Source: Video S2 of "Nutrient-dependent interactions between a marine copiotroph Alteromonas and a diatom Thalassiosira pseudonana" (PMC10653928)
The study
The authors grow Alteromonas sp. strain L15, a bacterium isolated from coastal seawater, alone or together with the diatom Thalassiosira pseudonana CCMP 1335 (Tp) under different nutrient supplies, and follow both organisms by cell counts, flow cytometry and microscopy.

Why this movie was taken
To watch the two organisms together soon after mixing. Tp cells (10^6 per mL in filtered autoclaved seawater with 0.1% Zobell medium, an organic nutrient broth) were left to settle in a cover-glass chamber. Then 10 µL of L15 suspension was dropped beside the field of view. Bright field on a Nikon A1R microscope (methods give a 20x objective); no stain or fluorescent marker is described for this recording, so grey levels show only optical contrast. Single panel, real-time recording made at 1 min and at 10 min after adding L15; the opening frame is labelled 1 min. The exact cut point and frame interval are not given. No individual cell is marked. Scale bar 10 µm.

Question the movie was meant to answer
How do the bacteria move and where are they relative to the diatom cells at the two times, and does anything differ between them?

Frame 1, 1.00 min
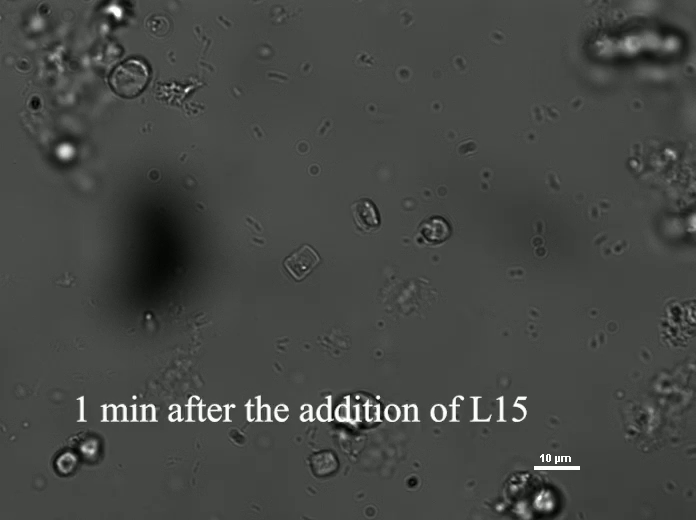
Two partners of very different size and mobility have just been brought together. *Thalassiosira pseudonana* is a photosynthetic diatom in a rigid silica shell; its vegetative cells cannot swim, so they have settled on the glass. They appear as boxes about 5–7 µm across from the side and as discs end-on, with refractile contents inside. The short rods, roughly 2–3 µm long, are most likely L15, although nothing labels them.

Alteromonas species typically swim with a single polar flagellum and live on dissolved organic matter. In other diatom–bacterium pairs, sugars and amino acids leaking from the alga form a thin enriched zone, the phycosphere, that motile bacteria can find by chemotaxis. The broth here also supplies organic food. That could weaken the attraction, but in earlier work with this diatom added organic matter triggered *Alteromonas* to move toward it (PMC13059764). The movie asks whether L15 swims, and whether it gathers on or near the diatoms by 10 min.

At 1 min, rods are already scattered between the diatoms, some in pairs that may be dividing cells. The isolated diatoms in mid-field carry no obvious coat of bacteria, though one has a small dark body against its edge. Granular clumps, some with rod-like pieces, may be bacterial aggregates or diatom debris. A single frame cannot separate swimming from drifting or attached cells.

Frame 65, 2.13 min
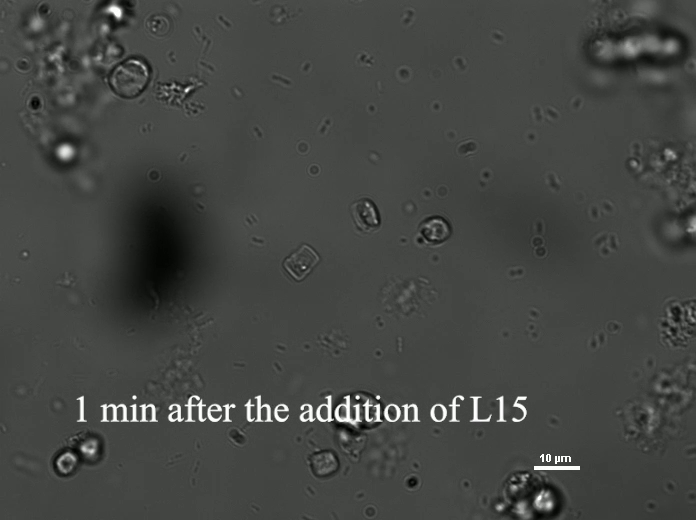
The bacteria fall into two groups, one held at the glass and one swimming. Most rods in focus keep their positions between the settled diatoms. They probably adhere to the glass, because free cells this small would drift and jiggle. In a small group away from the diatoms, cells change angle without leaving, as expected of cells loosely tethered at one end and turned by Brownian motion or a working flagellum.

Meanwhile, faint elongated cells cross the field. One travels about 12 µm toward the granular cluster by the large disc, lengthening in its direction of travel, and another covers about 10 µm in open water. Such nearly straight paths past neighbours that do not move show self-propulsion and cannot come from shared flow. These swimmers look faint because they are blurred by speed or lie out of focus.

The diatoms stay put and gain no bacterial coat; the dark body against one persists. The caption still reads 1 min, so this real-time clip may span only seconds, too short to judge recruitment.

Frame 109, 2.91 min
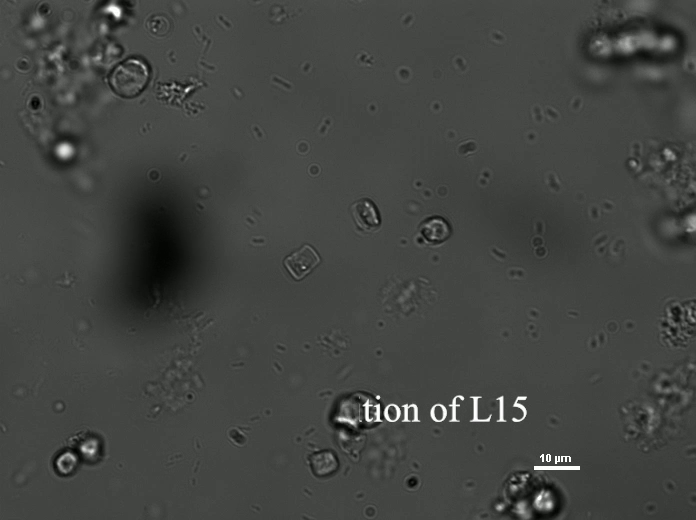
The two-group picture holds: most bacteria keep their places on the glass while a few swim past. One swimmer crosses about 18 µm of open water between the mid-field diatoms and the lower diatom along a nearly straight path. Another comes into view beside the right-hand mid-field diatom, leaves it without sticking, and slows close to an attached pair of rods farther right. In the pair of rods beside the other mid-field diatom, cells tilt and shift slightly around nearly fixed positions, supporting loose tethering at one end.

A thread, about 6–10 µm long as it is seen here, sways next to the clump. Its end nearest the clump stays put while the rest straightens, leans away and then looks shorter again, probably because it tips out of focus. It may be an elongated bacterium or short chain of undivided cells; the chitin fibres of *Thalassiosira* are usually straighter and stiffer. The back-and-forth bending fits Brownian motion or stirring by nearby swimmers, and does not show that it propels itself.

The diatoms remain immobile, with no visible build-up of bacteria around them, so this short stretch shows no recruitment.

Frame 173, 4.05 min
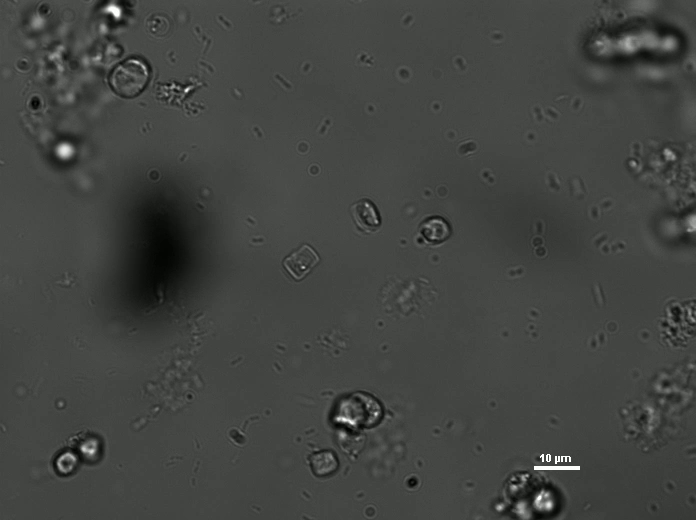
Swimming bacteria here explore surfaces and leave again. In open water between the mid-field diatoms and the right-hand clumps, one swimmer closes in on a stationary attached pair, works its way over and around it, briefly turns end-on, and then breaks away and swims about 26 µm along a nearly straight path. The pair stays behind. So this is a visitor that lingered at the glass and not an attached cell letting go. Slow circling close to a surface is common in flagellated bacteria, which tend to be held near walls as they swim.

A second swimmer heads to the edge of the right-hand mid-field diatom, touches it and is then no longer seen there. It either left out of focus or slipped behind the cell; no bacterium remains visible at that spot. L15 therefore meets diatoms within the first clip without every contact leading to adhesion. Several other cells cross 10–20 µm of open water.

With the caption gone, a small rod-like body can be seen projecting from the edge of the large lower diatom. It stays there throughout, so may be an attached bacterium, but its arrival was not seen. The diatoms remain still, with no accumulation around them.

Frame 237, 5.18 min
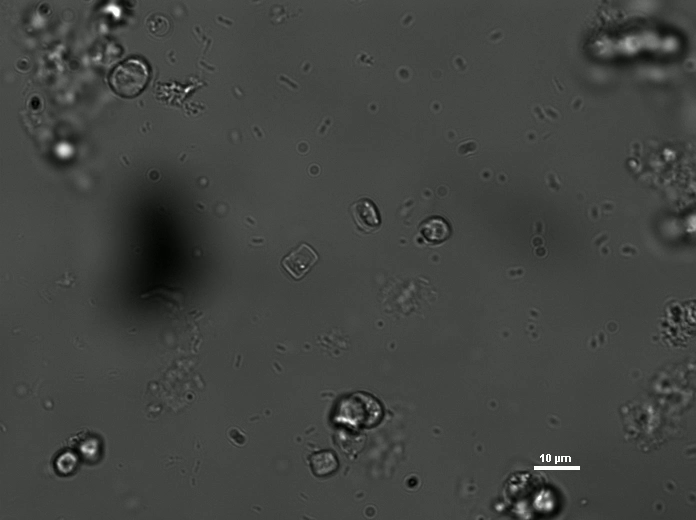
Weak attachment still governs how these bacteria use the glass: cells pivot on it, meet and part. Beside a stable pair near the right-hand clumps, a rod that first touches the pair shifts about 2–3 µm away and then stays in one place, where it lies flat, turns upright, tilts, shrinks to a dot as if seen end-on, then lies flat again. This is good evidence for tethering at one end; a working flagellum or Brownian motion could drive it.

Higher up, a free cell can be followed as it comes in, lines up end-to-end with an attached rod, stays there for some 20 frames and then leaves, with the first rod still in place. Arrival and departure rule out division, and the length of the stay suggests brief adhesion instead of a chance overlap. Other cells keep swimming, one crossing about 23 µm in a nearly straight line below this group.

The thread by the lower-left clump swings from upright to sideways, again like a flexible tethered filament. The diatoms gain no lasting bacteria, so these encounters show surface exploration, not recruitment to the alga.

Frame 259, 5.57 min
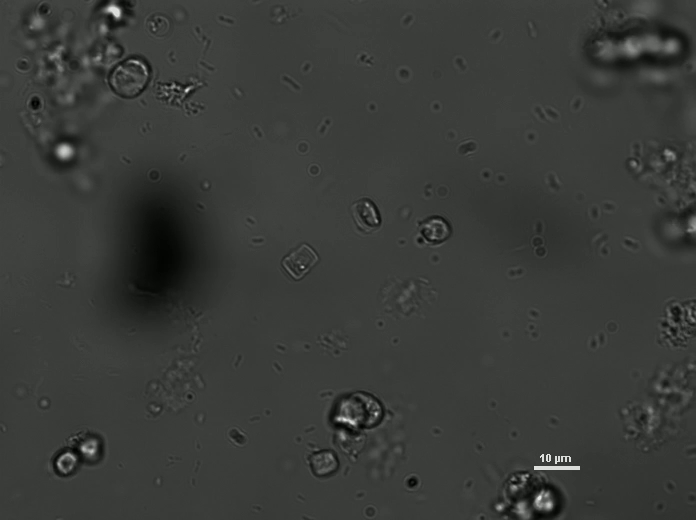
A bacterium reaches a diatom and stays, the first arrival visible in the movie. In the space between the two mid-field diatoms, a pale, elongated cell stretches toward the right-hand diatom, contacts its edge and remains there as a small dark knob, where none was present earlier. Its length along the approach suggests it came in end-first. One cell sticking does not show attraction, but it shows that L15 can settle on the alga within the first minutes. The blurred spot it passes stays in the same place throughout, so that spot is not a passing swimmer.

The tethered thread beside the lower-left clump is still being moved without travelling away. It bows one way, flattens with its free end raised, bows back and then looks short again. At full stretch it spans about 10–13 µm. Bacterial walls are too stiff for Brownian motion alone to bend a single cell this much, so I favour a hinged chain of cells or a soft polymer strand, stirred by swimmers or flow. A rigid curved filament rolling about its axis could look similar.

Other attached rods and diatoms keep their places. The final dimming affects the whole field evenly, so it is probably an editing fade, not a change in the cells.

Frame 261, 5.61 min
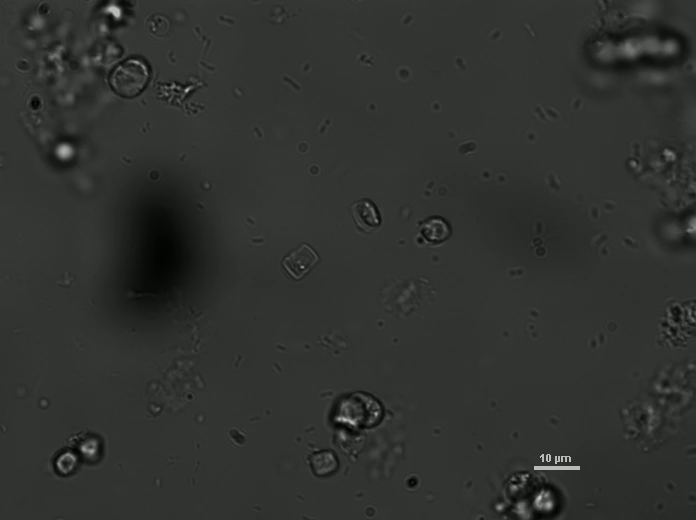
The system did not visibly change over these few frames. The settled diatoms and the attached rods keep their places and angles, including the small dark body against the right-hand mid-field diatom. The bacterium that recently reached the same diatom's edge is also still there, so its contact has outlasted a passing touch. Only the thread near the lower-left clump shifts slightly, its raised end settling until it lies almost level. This continues its earlier swaying and adds nothing about what drives it.

The stretch is too brief to test attraction to the diatoms, but the stillness of most rods again supports adhesion to the glass. The whole field keeps dimming evenly, so the fade is probably the transition to the 10 min recording. If so, the 1 min clip ends with most bacteria on the glass between the diatoms and only single cells touching an alga, the baseline for judging any later recruitment.

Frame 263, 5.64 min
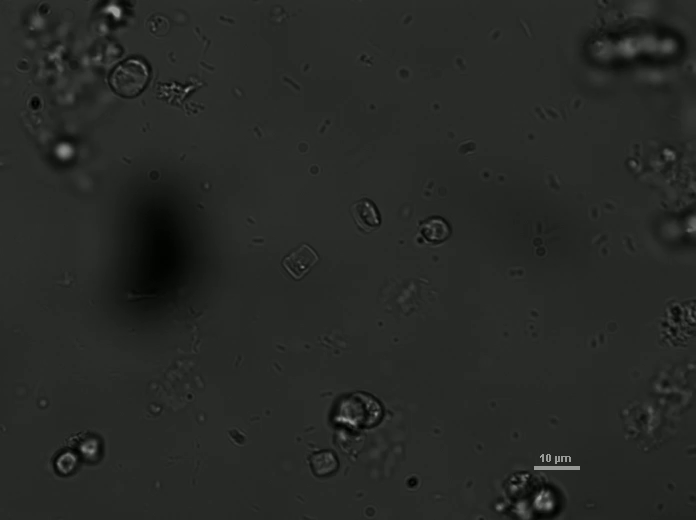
The system did not visibly change. The diatoms stay settled, the attached rods between them hold their positions and angles, and the small dark body remains against the mid-field diatom. The thread near the lower-left clump, which had been swaying, now lies almost level with no clear further movement, so its motion is intermittent at this timescale. That fits a passive, loosely held strand or chain stirred now and then, but so few frames cannot exclude a pause in active movement.

No swimmer can be followed here, and no bacterium is seen reaching or leaving an alga. The even fade lowers contrast, so faint out-of-focus swimmers could be missed, and their absence should not be read as a loss of motility. The interval adds no evidence of recruitment to the diatoms.

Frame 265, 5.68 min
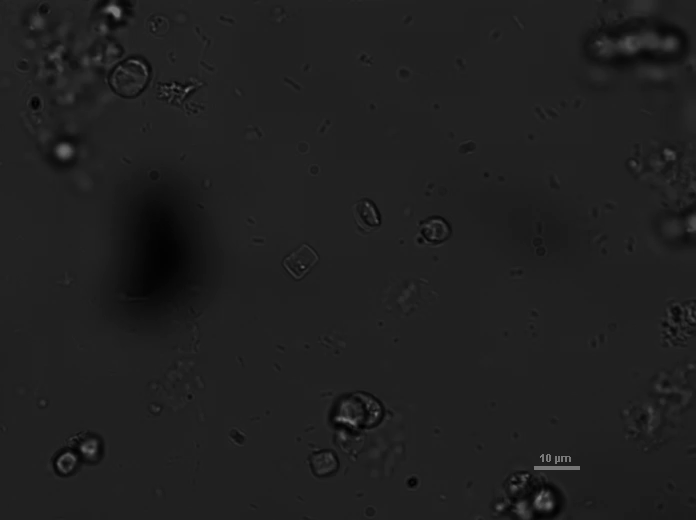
The bacteria and diatoms keep the arrangement already described, with no visible change in where either sits. The diatoms stay settled, most rods hold their places and angles on the glass, and the small dark body keeps its contact with the mid-field diatom, so firm adhesion still accounts for most of the visible bacteria. The level thread dips very slightly without travelling, which is too small a movement to identify its cause.

Near the granular cluster beside the large disc-shaped diatom, a faint, broader shape appears next to an attached rod in the last frame. It may be a swimmer passing out of focus, but one low-contrast appearance gives no path and could be the attached cell tilting.

No bacterium is seen reaching or leaving an alga. With the fade still deepening, this moment cannot show whether swimming has changed or recruitment has begun.

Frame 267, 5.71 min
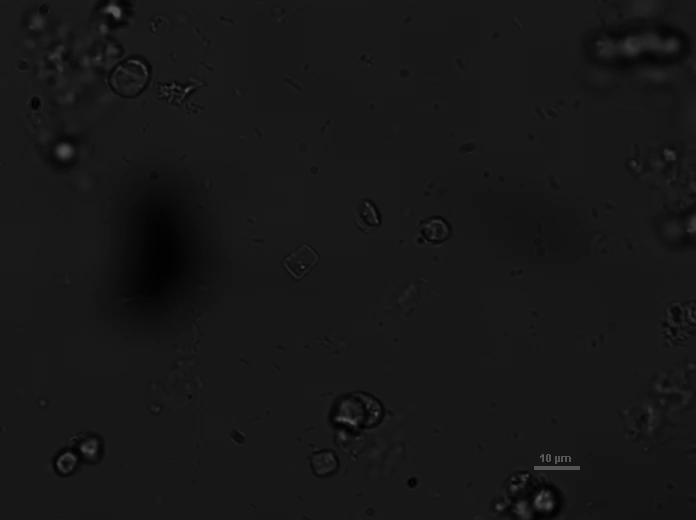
The system did not visibly change. The diatoms stay settled, the rods that remain visible keep their places and angles on the glass, and the small dark body still touches the mid-field diatom. No bacterium is seen arriving at an alga or leaving one.

The faint, broad shape that appeared beside an attached rod, out from the granular cluster near the disc-shaped diatom, seems to hold its place for one more frame and is then hard to make out, while the rod remains. This could be a cell swimming or tilting out of focus, but the deepening fade could hide it just as well, so it is weak evidence for motility.

These frames probably span only a fraction of a second of real time, too little for chemotaxis to redistribute a population. The lack of build-up around the diatoms therefore says nothing about whether L15 is attracted to them.

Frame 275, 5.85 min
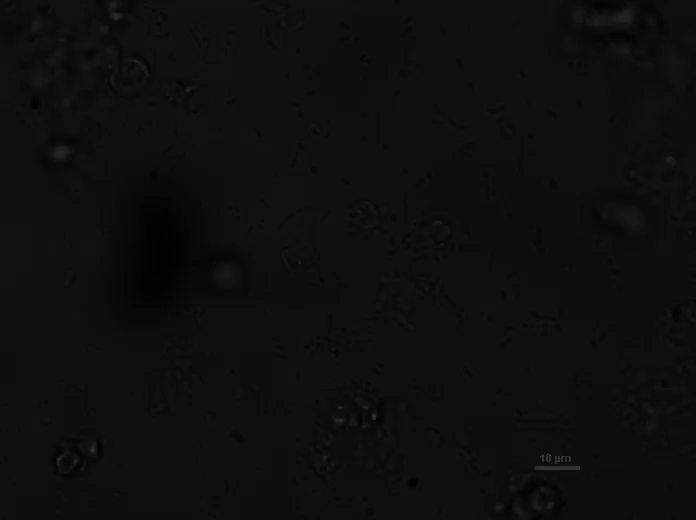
The scene has jumped to the second recording, so differences here reflect minutes of settling, swimming and drift rather than continuous motion. The same diatoms hold their places, including the large disc near the granular cluster, the mid-field cells and the lower-left pair, as expected of non-swimming cells settled on the glass.

The bacteria have changed most. Although the fade leaves little contrast, the two mid-field diatoms already have ragged outlines with short projections, the lower clump looks granular, and many more rods dot the glass between them. L15 has therefore probably gathered both on some diatoms and on the glass during the unrecorded gap. How firmly these cells are held cannot be judged in so dim a view.

Material above the focal plane has moved too. A blurred round body about 6–7 µm across now lies left of the mid-field diatoms, a larger blurred body lies to their right, and the out-of-focus chain in the upper right has shifted. These are too large for single bacteria and are probably suspended diatoms or clumps carried by flow.

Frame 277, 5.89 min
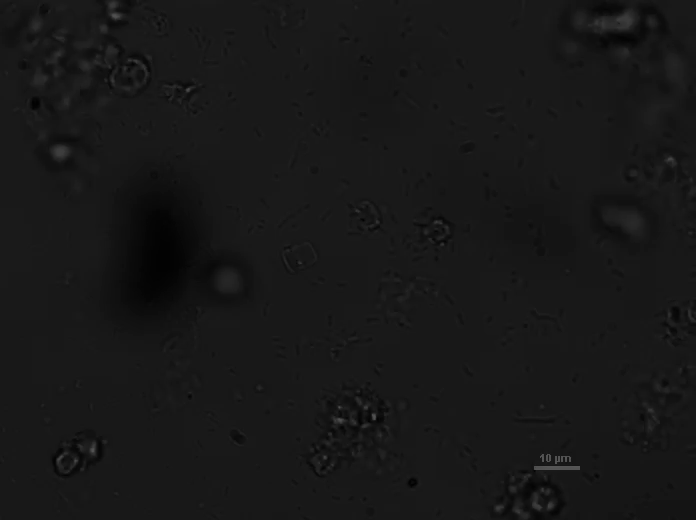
L15 has probably begun to colonise many of the diatoms. As the picture brightens, the right-hand mid-field diatom shows short rod-like projections around its edge, and its neighbour has a ragged outline; both lacked a coat at 1 min. The lower diatom clump, smooth-edged then, is now granular all over. Nearly all of these cells came during the unrecorded gap, by chemotaxis or by chance collision and sticking.

Attachment looks uneven. The pale rectangular diatom nearby remains bare and may be an empty silica shell leaking no food, although that is a guess. The large disc has changed in another way: its face, smooth at 1 min apart from a faint band, is now speckled and its rim beaded. Bacteria lying on it end-on could do this, or its own contents could be breaking up. Rods also radiate from the granular cluster beside the disc, but that area already held clumped material.

Many rods lie between the diatoms, so recruitment is partial. The blurred round body drifts about 1 µm while settled cells stay put, supporting a suspended cell or clump. Swimming cannot yet be compared.

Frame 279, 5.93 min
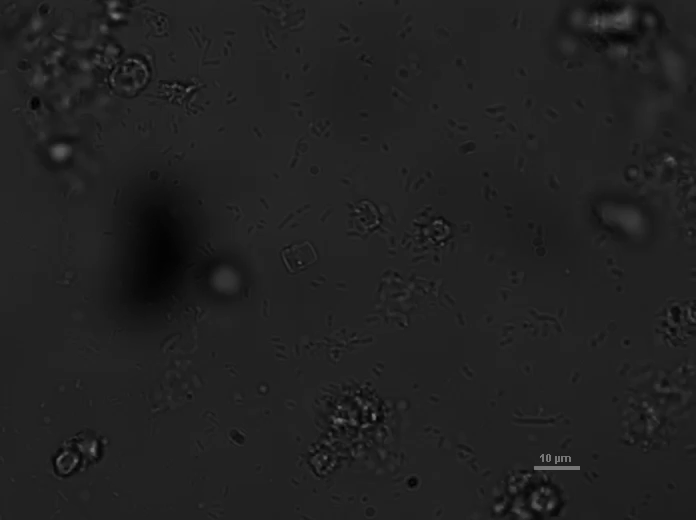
L15 appears to have attached to many diatoms by one cell pole. As the fade-in lifts, rods stick outward like bristles from the right-hand mid-field diatom, and shorter projections ring its neighbour, strengthening the case for colonisation. End-on attachment is common in other polarly flagellated bacteria, where the pole touches first or carries the adhesive.

The pale rectangle still lacks bristles and looks hollow apart from one small spot, consistent with an empty shell. The lower-left pair, which appears to have contents, also carries no bristles, only a few small knobs along its edges. Food leakage from living cells therefore cannot by itself explain the pattern; differences in diatom health, surface chemistry or chance encounters may matter. The large disc has a speckled face and beaded rim, so it cannot be counted as clean.

Rods also radiate from a small cluster above the lower clump, suggesting that L15 adheres to debris or to other bacteria too. The many rods on open glass are not produced by brightening alone, because the same areas held far fewer at 1 min. Most hold position, but a faint streak in the upper middle of the field already advances along its own axis, probably a swimmer.

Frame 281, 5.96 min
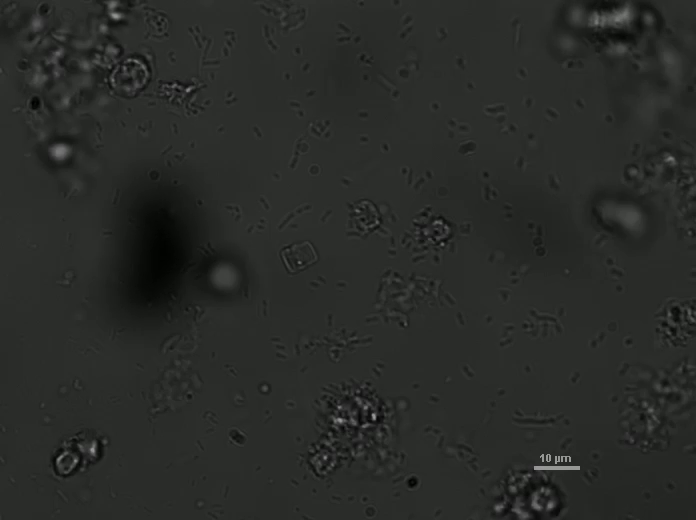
Bacteria are swimming among the attached cells as the second clip brightens. Near the upper-right chain, a faint rod about 5 µm long moves nearly 4 µm along its own axis, and a second streak, in the upper middle of the field, advances about 3 µm lengthwise toward an attached pair of rods. Two cells moving in different directions past still neighbours cannot both be carried by one current, so both probably swim.

The coats on the two mid-field diatoms hold as stable attachments. The same rods keep sticking outward from the same cells, as expected of adhered bacteria and not swimmers caught in passing. The rods radiating from the cluster above the lower clump are equally steady, so L15 probably holds on to debris or to other bacteria about as firmly. The pale rectangular diatom still has no coat.

The blurred round body to the left moves another 0.7 µm or so, but back the way it came, while settled cells stay put. Such wandering suits a suspended diatom or clump stirred by swimmers or uneven currents better than steady flow. No bacterium is seen reaching or leaving a diatom.

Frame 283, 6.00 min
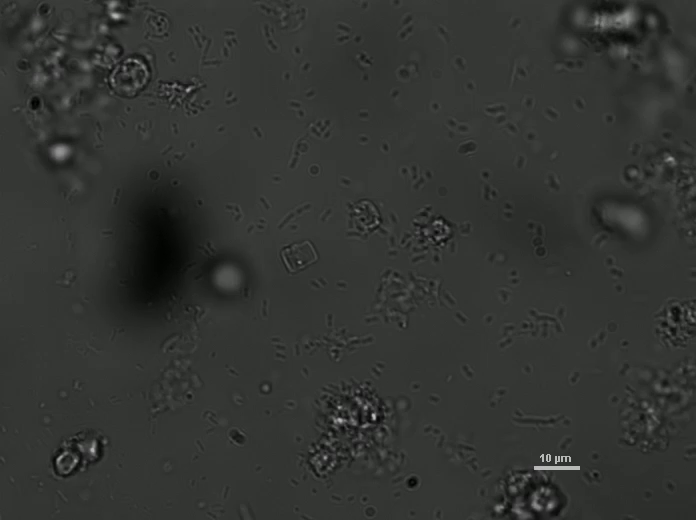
At least two bacteria swim freely in this later recording, while the cells on the diatoms stay attached. The faint rod beside the upper-right chain travels about 8 µm along its own long axis, in two similar steps. Its path runs across the slight drift of the blurred round body, and it moves much farther, so self-propulsion explains it better than shared flow, although currents can differ with depth.

Farther left, the second, oblique streak moves about 7 µm lengthwise until it reaches an attached pair of rods and is lost against them. Its steps match those of the first swimmer, so it is travelling and not tipping upright on a tether. Another faint, elongated shape in nearby open water is probably a third swimmer.

The bristle-like coats on the two mid-field diatoms persist, and the pale rectangle stays uncoated. L15 therefore retains motile cells alongside attached ones, but none of these movers visibly reaches a diatom.

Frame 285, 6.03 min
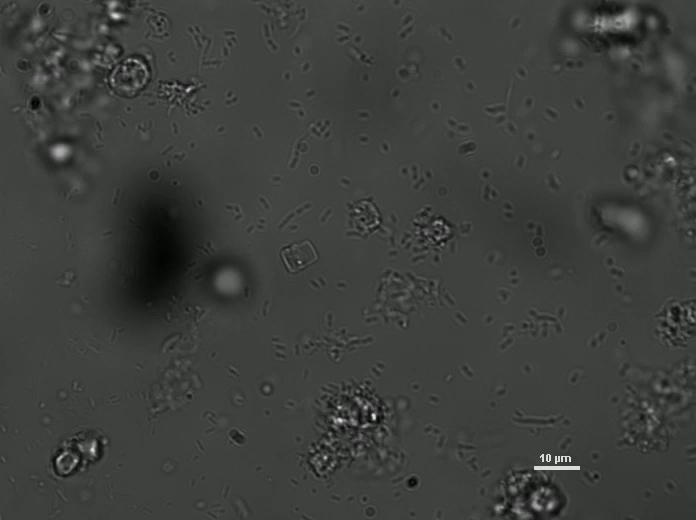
Bacteria still swim, while the coats on the diatoms hold. The faint, long rod below the upper-right chain advances roughly 5–6 µm more, again along its own long axis, and its leading end now lies close to a few rods attached to the glass. Continued lengthwise travel strengthens the case for flagellar propulsion, although whether it stops, sticks or passes by is not yet visible. The movie repeats some recorded images, so the pause before this step is not a pause by the cell, and an absolute speed cannot be worked out.

The second swimmer reappears partly beyond the attached pair it had reached, so it did not stop on meeting them.

The blurred round body left of the pale rectangle shifts about 0.7 µm, now downward. Its changes of direction suit a swirling current or nudging by bacteria better than steady flow.

Bristle-like rods remain on the two mid-field diatoms, and the pale rectangle stays uncoated. No bacterium is seen arriving at an alga.

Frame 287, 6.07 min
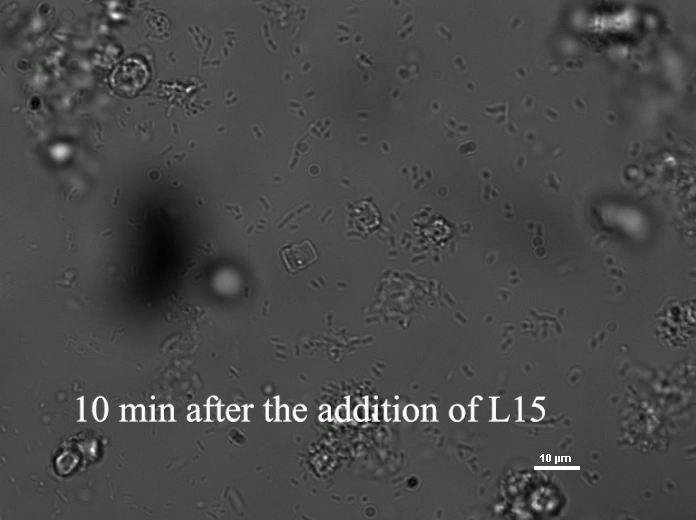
The swimmer below the upper-right chain comes up against the end of its attached neighbours and is still there when this stretch ends. It advances only about 2 µm more and its image shortens from about 8 to about 5 µm, as expected of a cell that slows or tilts on reaching an obstacle. Its great length at full speed was probably motion blur, though a filamentous cell is possible. The rods it meets keep their places and angles.

The caption now confirms that this is the 10 min recording, so nearly all of the bristle-like coats developed between the two clips. They persist on both mid-field diatoms, and rods fringe the lower clump until the caption covers part of it. A pale ring-shaped cell above the large disc, nearly clear at 1 min, now carries several rods as well. If it is an empty shell, emptiness alone does not keep bacteria off, and the bare pale rectangle needs another explanation. The large disc stays speckled and beaded.

The blurred round body has almost stopped, so its drift is intermittent. No bacterium is seen reaching or leaving an alga.

